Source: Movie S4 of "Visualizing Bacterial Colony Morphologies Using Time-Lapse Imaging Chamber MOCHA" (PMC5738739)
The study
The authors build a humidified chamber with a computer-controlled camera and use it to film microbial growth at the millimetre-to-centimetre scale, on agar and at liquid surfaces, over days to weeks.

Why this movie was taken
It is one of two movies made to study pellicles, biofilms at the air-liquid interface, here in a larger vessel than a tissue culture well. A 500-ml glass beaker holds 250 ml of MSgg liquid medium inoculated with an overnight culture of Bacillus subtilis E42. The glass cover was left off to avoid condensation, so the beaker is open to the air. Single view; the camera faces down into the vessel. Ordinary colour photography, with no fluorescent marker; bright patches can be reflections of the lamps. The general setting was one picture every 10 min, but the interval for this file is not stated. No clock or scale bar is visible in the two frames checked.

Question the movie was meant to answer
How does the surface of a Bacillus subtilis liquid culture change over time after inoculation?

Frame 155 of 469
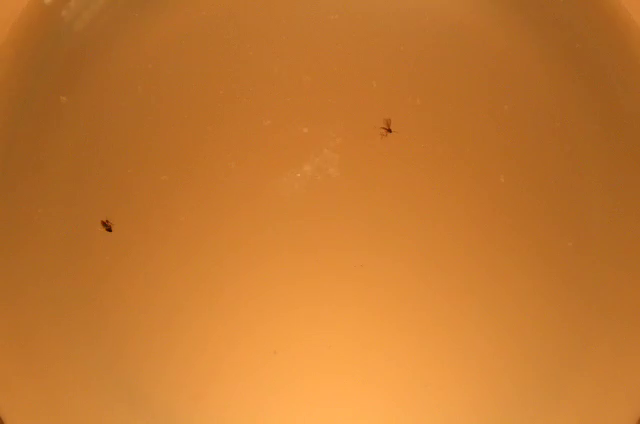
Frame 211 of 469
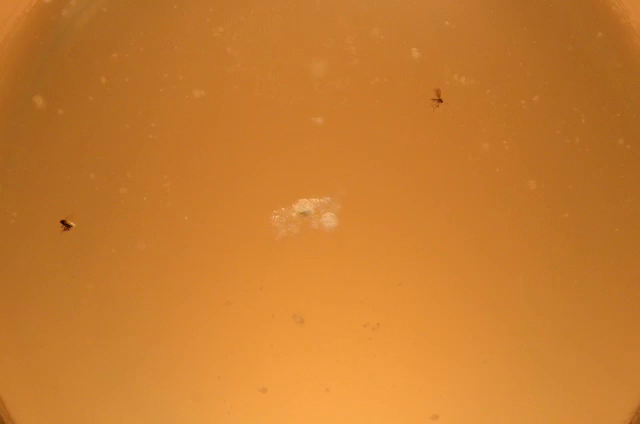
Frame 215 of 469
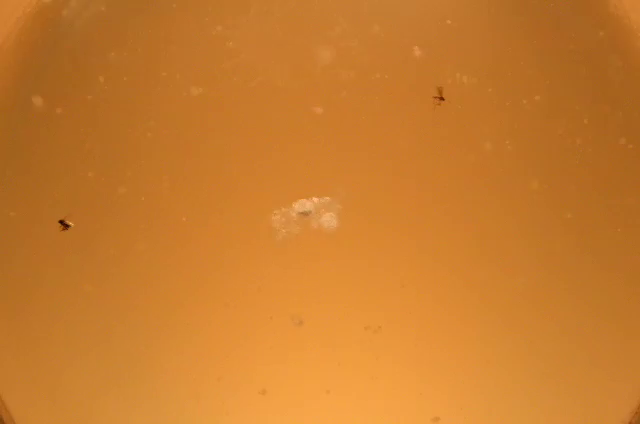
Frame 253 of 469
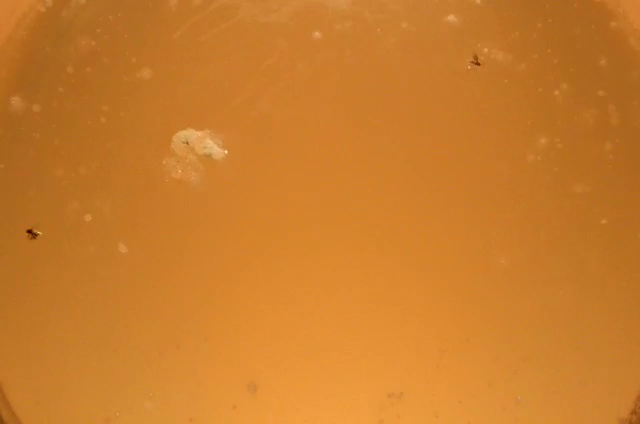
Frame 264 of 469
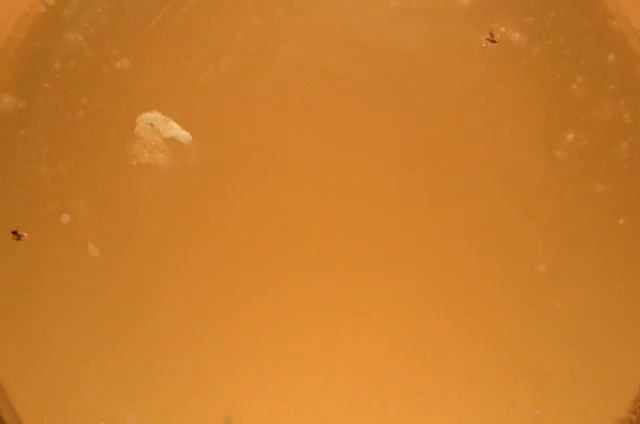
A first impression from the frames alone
The centre of surface spreading seems to migrate: a fleck, then the patch, reverse direction while other markers keep going. On the contact sheets the lobed patch first creeps toward the near wall (about 134-228), then turns back and runs to the far wall. A fleck beyond it, probably the same object throughout, also drifts nearward, but reverses earlier, around 201-215. The ring-shaped speck keeps moving nearward and the upper insect keeps moving farward, so a camera shift cannot explain this. Reversals in that order are what a divergence point moving nearward past the fleck and then the patch would produce. The notes describe outward motion but not this reversal. Inference: the site where new surface is made or pushed up is mobile, as a wandering warm plume, a shifting surfactin source or uneven film growth might be. Surface tension balance changing at the walls is another option.

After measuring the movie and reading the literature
Drifting surface centre wanders, not one migrating source
In one beaker of Bacillus subtilis, before the wrinkled film forms, floating specks drift slowly outward from a centre that shifts back and forth, and two of six tracked objects, both near the middle, turn around while the others do not; the cause is untested.

Not tested, and needed for any cause: floating beads, a side view of the wall, surfactin and matrix mutants, a known frame interval, a second beaker. The one available test of the first reader's idea, whether a single centre passes the patch as it turns, came out against it.

Before a wrinkled pellicle forms, the beaker surface carries white flecks, a lobed patch and trapped insects. The reported reversals are real in this single beaker: 2 of 6 tracked objects turn around. The fleck, one object from frame 116 to 262, moves farward, nearward from 182, farward from 205, stalls at 222-228 and leaves. The patch drifts nearward, stands still at 210-223, then runs farward and left. Two ring specks keep moving nearward and the upper insect farward. The camera did not move enough to matter.

Tracers other than fleck and patch nearly all point away from one region. Its y is 101-121 at frames 191-203, 175 at 215, 104 at 223, about 165 at 231 and 239 by 271, so it wanders; before 187 two fits disagree by tens of pixels. It moves nearward past the fleck about when the fleck turns at 205. By the outer tracers it had not passed the patch when the patch turned at 223-231. Interpolating between fleck and ring gets the patch's direction right in 25 of 31 samples, but most misses surround its turn, and this estimate differs from the outer fit by 60-80 px later. Only two objects sample the middle, so local sources and uneven stretching cannot be separated.

What moves? Few moving specks can be matched up to frame 113 and nearly all from 117, although an insect stops jumping about then too. Around 256-276 the speckled layer seems to have a scalloped inner edge that withdraws to the wall with the patch and insects, judged by eye. With assumed scale and interval the drift is roughly 0.3-1 mm/h, near published pellicle wall climbing. These favour a thin film carried unevenly outward. Against it, the patch moves 5.9-6.2 px/frame while specks 78-113 px away move 1.6-2.6, no edge is seen during the reversals, and an affine flow fails to predict the patch. A film would have to stretch or tear.

The source paper already reports outward displacement in this movie and suggests surfactin; Fig 2d plots nothing and the supplement covers other experiments. Neither of two other movies opened can test it. What remains new is the reversal detail and the wandering centre, in one beaker, without a cause.

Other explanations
1) First reader's version: one centre moves nearward past the fleck and then the patch. Half fits. The centre moves nearward at 203-215 as the fleck turns farward, but returns farward at 219-227, and at 227-235 the outer-tracer centre (y 128-168) is still farward of the patch (y 213-200), which already runs farward. Interpolating vertical speed between fleck and ring gives the patch's direction in 25 of 31 samples (r 0.79); the 6 misses are at 167, 209-218 and 224-230, mostly around the turn, with 215 predicting -1.19 against -0.04 seen. From 233 it agrees, zero near y 220-242. Strict single-point version: about 0.15. The outer fit and the fleck-ring zero disagree by about 60-80 px at 236-254, so where the centre lies near the turn is unresolved.
2) Several local, short-lived sources, or uneven stretching near the middle. Compatible with the best explanation; only two objects sample the middle, so these cannot be told apart. About 0.5 as the detail of it.
3) Patch driving itself by one-sided surfactant release: it runs several times faster than predicted and than specks 78-113 px away at 243-251. But a speck 34 px away (possibly part of the patch) moves with it at 243, and at 259 specks 28-66 px away move at 2.35-2.97 against its 3.17. About 0.15; it would not explain the fleck.
4) Warm plume or bioconvection on a free surface: no plume pattern seen in the beaker, motion slow and smooth; turbidity could hide plumes and slow drag on a film remains possible. About 0.1.
5) Camera shift or misidentified object: contradicted by checks and by simultaneous opposite motions; below 0.03. A falling liquid level was not measured, but does not by itself give opposite motions.
6) Insect stirring: the insects drift passively after about 136; below 0.05.

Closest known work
Nearest: PMC5738739 (source; passages opened): outward displacement in this same movie, surfactin proposed. Left as new: the reversals of 2 of 6 objects, the wandering centre, and the inner edge seen by eye.
PMC6499031 (passages opened): B. subtilis pellicles in a cuvette from the side; abrupt surface-tension drop, a net then a monolayer of cells, pellicle climbing the wall at 1.3 then 0.3 mm/h, streaks in the liquid at about 40 um/s. Same kind of slow film transport to walls; no top view of motion or divergence centre in the passages read.
PMC9005697 (passages opened): rheology and imaging of pellicle stages, bioconvection, wall climbing; no surface drift in the passages read.
PMC5884953 (passages opened): shifting aggregates and vortex-like motion in liquid before the pellicle; not slow surface drift.
PMC11754971 (passages opened): surfactin speeds pellicle development; no flow in the passages read.
PMC4613199 (abstract opening only): biosurfactant film flow mapped with beads on a swarm on agar.
PMC8157956 (abstract opening only): wrinkling of Vibrio pellicles.
Angelini et al. 2009 (surfactant waves) is cited in PMC6499031; a search did not return it, so not read.

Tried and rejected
Camera shift rejected. Fleck swapped for another object rejected (a check continuous track). Smooth nearward migration of one centre rejected. Affine flow as a predictor of patch speed failed. Plumes in the beaker looked for and not found, while the same kind of filtering shows streaks in the well movie. The straight diagonal stripes before frame 94 are scenery that turbidity hides. Not done: measuring the inner edge over time, testing whether the retreating layer is solid, measuring liquid level, fixing scale or frame interval.

